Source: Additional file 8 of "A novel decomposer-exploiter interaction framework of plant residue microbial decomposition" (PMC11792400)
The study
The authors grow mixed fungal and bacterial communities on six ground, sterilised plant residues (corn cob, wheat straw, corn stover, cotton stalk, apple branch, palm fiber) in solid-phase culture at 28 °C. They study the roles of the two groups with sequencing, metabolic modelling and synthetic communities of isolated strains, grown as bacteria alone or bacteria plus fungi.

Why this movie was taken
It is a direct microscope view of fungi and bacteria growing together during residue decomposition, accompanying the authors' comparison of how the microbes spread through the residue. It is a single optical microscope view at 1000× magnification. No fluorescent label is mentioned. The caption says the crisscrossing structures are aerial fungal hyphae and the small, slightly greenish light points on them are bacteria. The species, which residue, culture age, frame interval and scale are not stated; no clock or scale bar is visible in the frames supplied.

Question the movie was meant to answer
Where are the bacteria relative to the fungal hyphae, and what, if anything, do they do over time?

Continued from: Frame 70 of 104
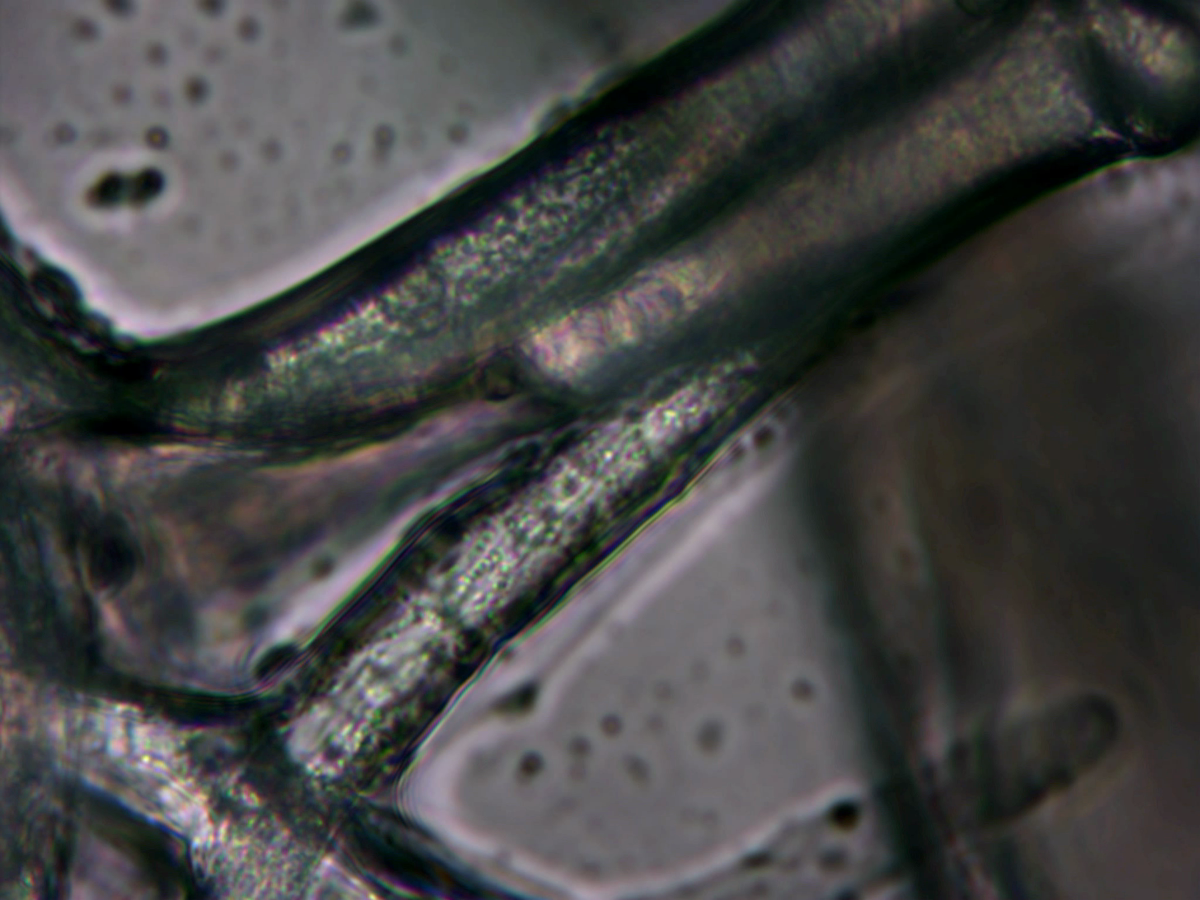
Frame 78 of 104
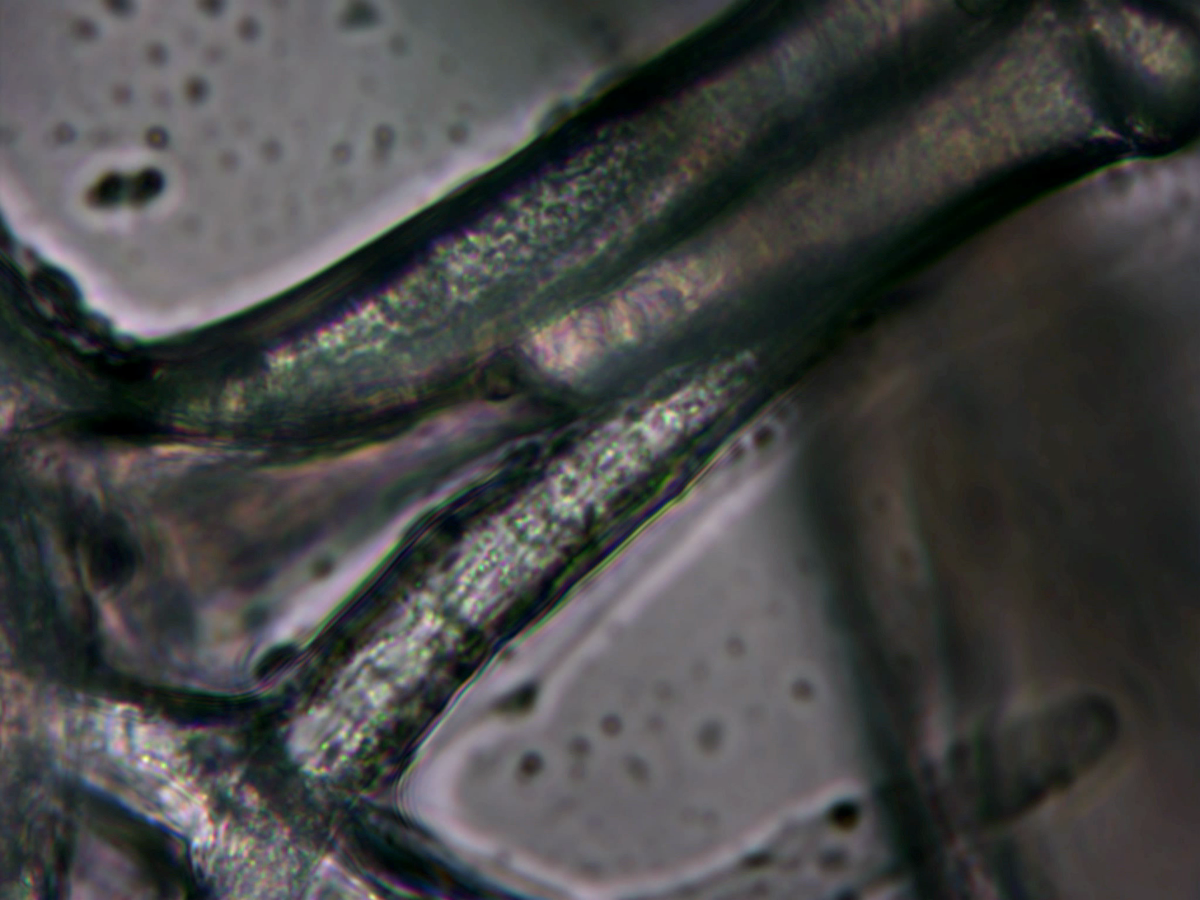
The ring-shaped body in the central hypha keeps its place and its outline through this interval, while the speckle around it changes and points run past toward the lower junction. Its persistence makes a chance arrangement of points unlikely and favours a real, anchored or slow body, such as a vacuole, a droplet or an attached cell.

Rearrangement of the remaining points is gradual: some clusters in the middle stretch stay recognisable over several frames while their neighbours change. That fits particles hindered by crowding or a viscous surrounding, though slow bacteria or cytoplasmic granules would both look like this. The runners move in straight lanes through the same hypha, so slow and fast particles coexist, as organelles do along cytoskeletal tracks, or as attached and swimming or drifting bacteria could. The lower cross-line and notch persist, and no points leave the strand for the open spaces.

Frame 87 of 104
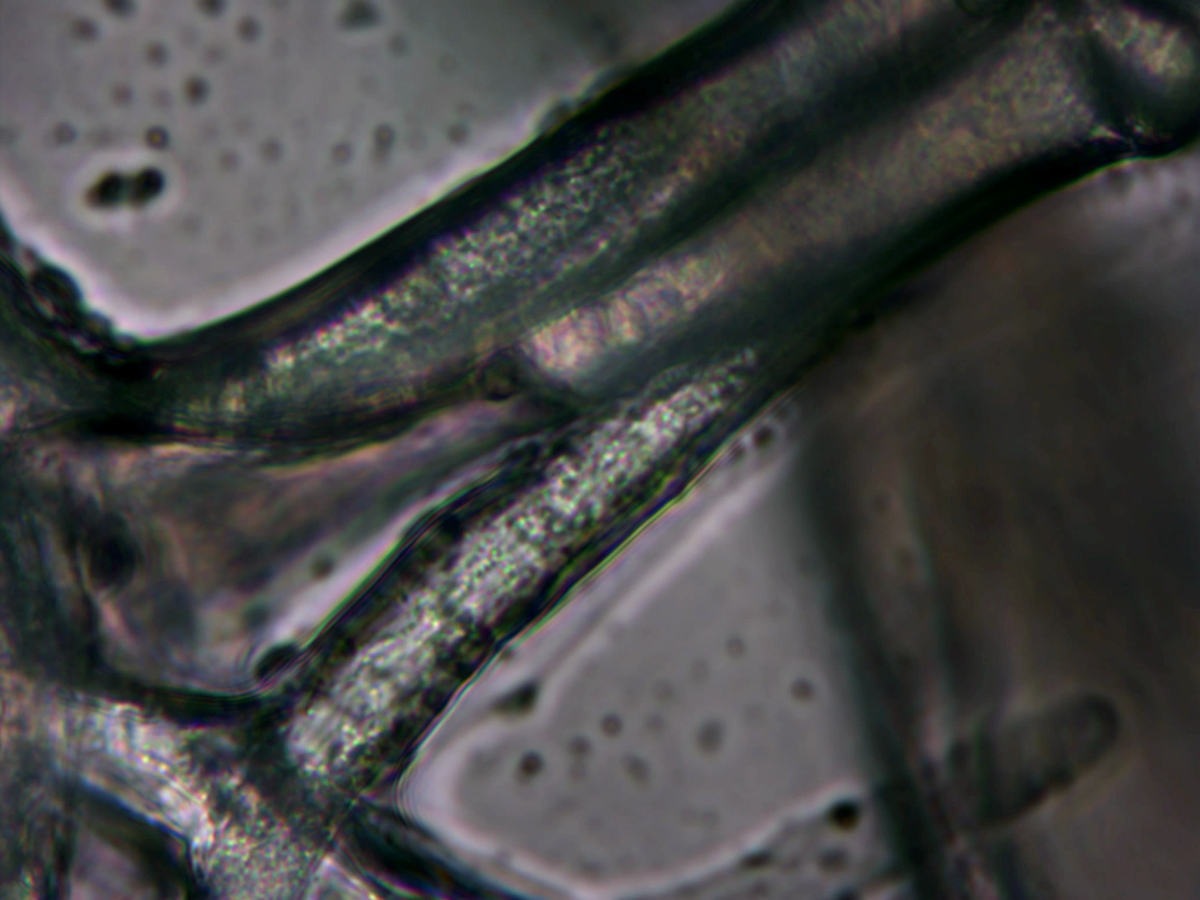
At least two runners pass the lower cross-line of the central hypha on their way toward the junction, one of them ending a run slightly longer than the hypha is wide. Particles in several lanes thus cross this line, while most of the crowded points still only shuffle. The ring-shaped body in the upper-middle stretch stays at the same place, but its outline slowly becomes less complete as the speckle around and over it changes.

The lower cross-line loses contrast on part of its length toward the end, leaving mainly its side notch, as points rearrange across or beside it. Repeated crossing means the line is not a closed wall to these particles. A fold or constriction under a liquid film, or a perforated septum, still fits, so it does not show whether they lie inside or outside the hypha. I see no escape into the open spaces. One-way transport along the hypha is clear, but its carrier, swimming, film flow or the fungus's own streaming, is not.

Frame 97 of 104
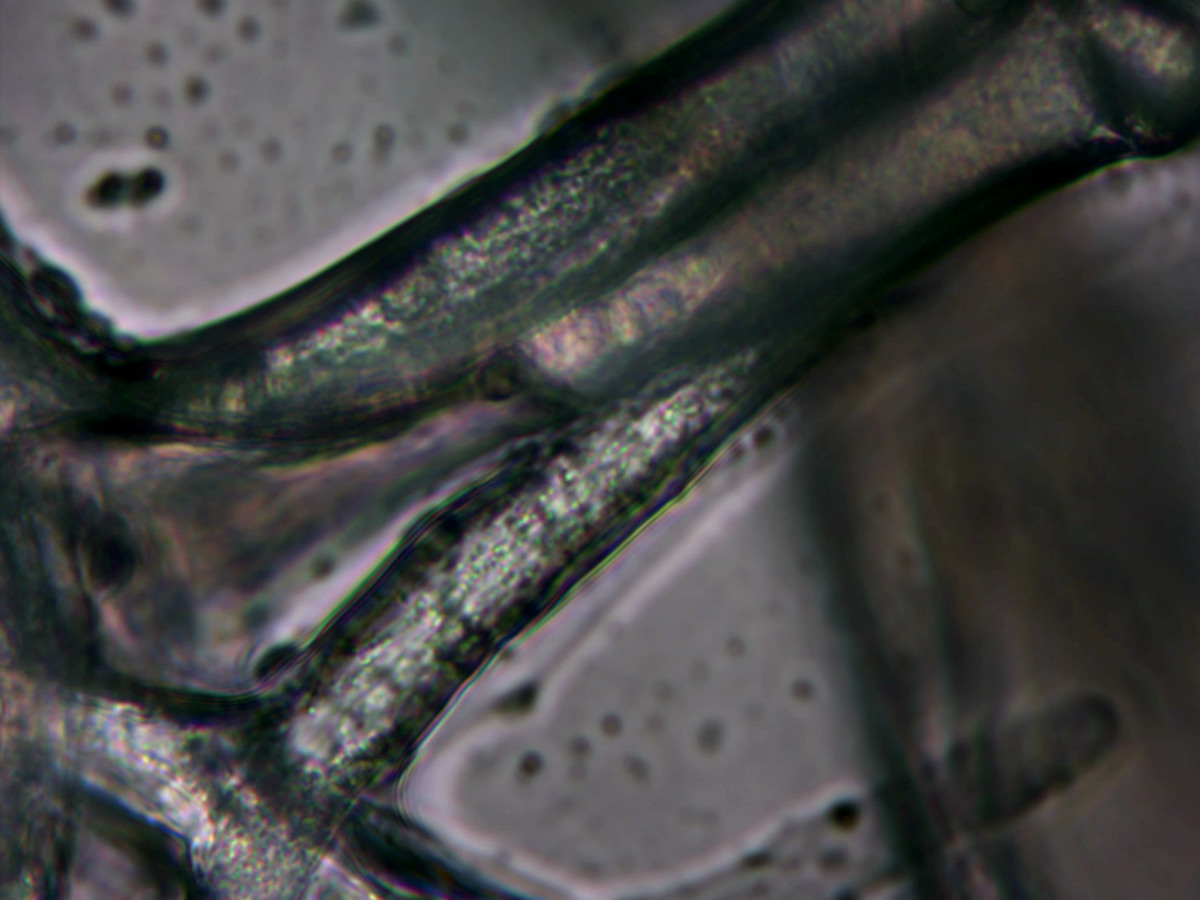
Transport toward the lower junction continues but is less one-sided than before, while most of the crowded points keep shuffling locally. By the end the central hypha again looks like a chain of bright clusters separated by darker gaps. The gap at the lower cross-line and its side notch stays within about a point's width of its place and is somewhat clearer, while the speckle on both sides rearranges. A gap that keeps its place as its contrast changes fits a fold, constriction or septum partly masked by mobile points. The darker break between the middle and upper stretches is less sharply defined and could be uneven packing.

The clusters themselves do not advance; only single points run. No points move into the open spaces, where the dark bodies remain fixed. If the points are bacteria, the hypha both holds most of them and carries a few along it. Confinement within its margins and travel in lanes would also be expected of granules inside it, so the movie still does not decide between them.

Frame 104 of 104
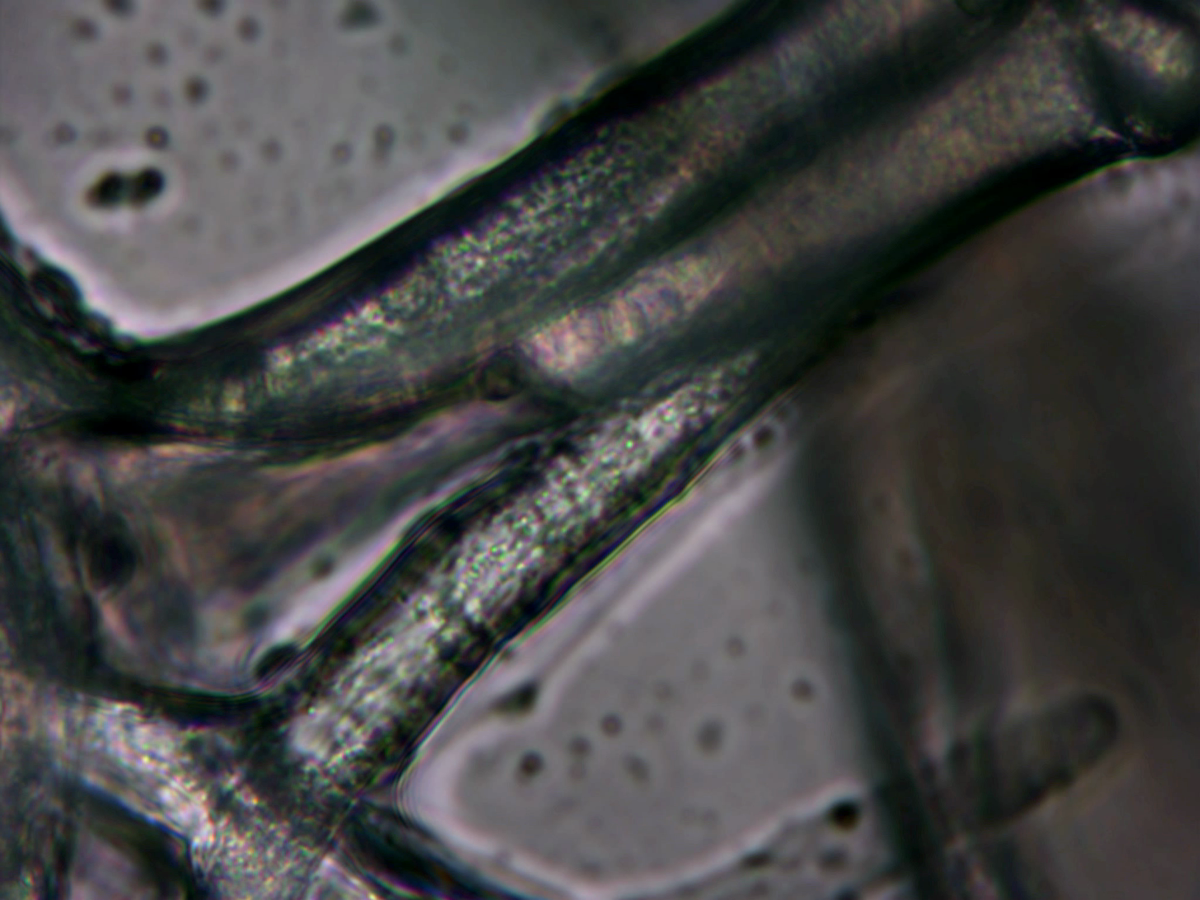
The crowded points are still shuffling within the central hypha as the movie ends, with a remaining bias of movement toward the lower junction. The darker break between its middle and upper stretches partly fills with speckle, so it was probably uneven packing, while the lower cross-line remains as a dark gap within about a point's width of where it began. A septum, a constriction or a fold beneath an outer layer of points would fit, but it is not a closed barrier, since runners have crossed it.

Over the whole movie, the points remain concentrated along hyphae; most jostle in place, while a minority run one way in straight lanes, with no visible spreading or hyphal growth. If they are bacteria, as captioned, this is transport along a hypha such as a fungal highway would give. If they are fungal granules, it is streaming or motor-driven traffic inside. A bacterial stain, comparison with killed or non-motile cells, or a cytoskeletal inhibitor could separate these.

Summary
In this decomposer community, fungal hyphae bridge gaps in the residue. In other systems, enzymes, exudates and liquid films on hyphae can feed bacteria and let them move. The frame interval is unknown, so times are frame numbers.

At frame 1, fine bright points, captioned as bacteria, already crowd the central hypha, the broad strand above it and the junction below. From frame 1 to 104 most of them jostle in place, in the broad strand as well as the central hypha, while the hyphal margins and the dark bodies in the open spaces stay fixed. In the central hypha a minority run along straight lanes, at roughly half a point's width per frame and overwhelmingly toward the lower junction. This bias lasts all movie, weakening after about frame 87. Some runners cross the lower cross-line (near frames 30, 58 and 83), and one travels slightly more than a hyphal width between frames 55 and 91. Bands of uneven packing become clearer around frame 42 and even out by frame 61. A ring-shaped body becomes distinct by frame 61, holds its place, and slowly loses its outline after about frame 80. I saw no escape into the open spaces, division or hyphal growth. The system was in a steady state of local jostling plus one-way traffic.

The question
The movie answers this partly. If the caption's identification is right, the bacteria are concentrated along the hyphae and largely absent from the open spaces (frames 1, 32, 61, 78 and 104). Most rearrange locally, and some travel along the central hypha in one direction, which Brownian motion alone cannot explain. What carries them is open: bacteria swimming in, or drifting with, a liquid film on the hypha, or organelles moved by cytoplasmic streaming or motors inside it. Swimming along hyphal liquid layers is known for Serratia on Mucor (PMC5780524), and a mix of jostling and running is known for peroxisomes in Ustilago hyphae (PMC4895713). The movie therefore shows transport along a hypha, but does not prove a fungal highway, because it does not show that the runners are bacteria on its outside.

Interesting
1. The central hypha has a cross-line that is present as a dark gap from frame 1, is clearest around frames 45 to 80, and shifts by only about a point's width by the end. Points run across it without stopping, so it is not a closed wall to them. It could be a perforated septum with granules inside, or a fold or constriction under an outer film. Wall and membrane dyes with confocal sections would show which.

2. A banded patch in the broad strand keeps its place while nearby speckle rearranges. Its units look rounder at frame 1 and more like crossbars at 32. It could be a row of vacuoles or spores, or wrinkled wall. Confidence is low; vacuole and wall stains plus focal stacks would test it.

3. The central hypha is about 20 point-widths across. If the points were bacteria a micrometre wide, it would be some 20 micrometres wide, broad for a hypha. Either the points are smaller, as granules often are, or the strand is a wide hypha, a bundle or a leftover plant fibre. Nearly uniform run direction also hints at the fungus's own streaming. This is a guess; a scale calibration, a bacterial stain, and chitin and cellulose stains would settle it.

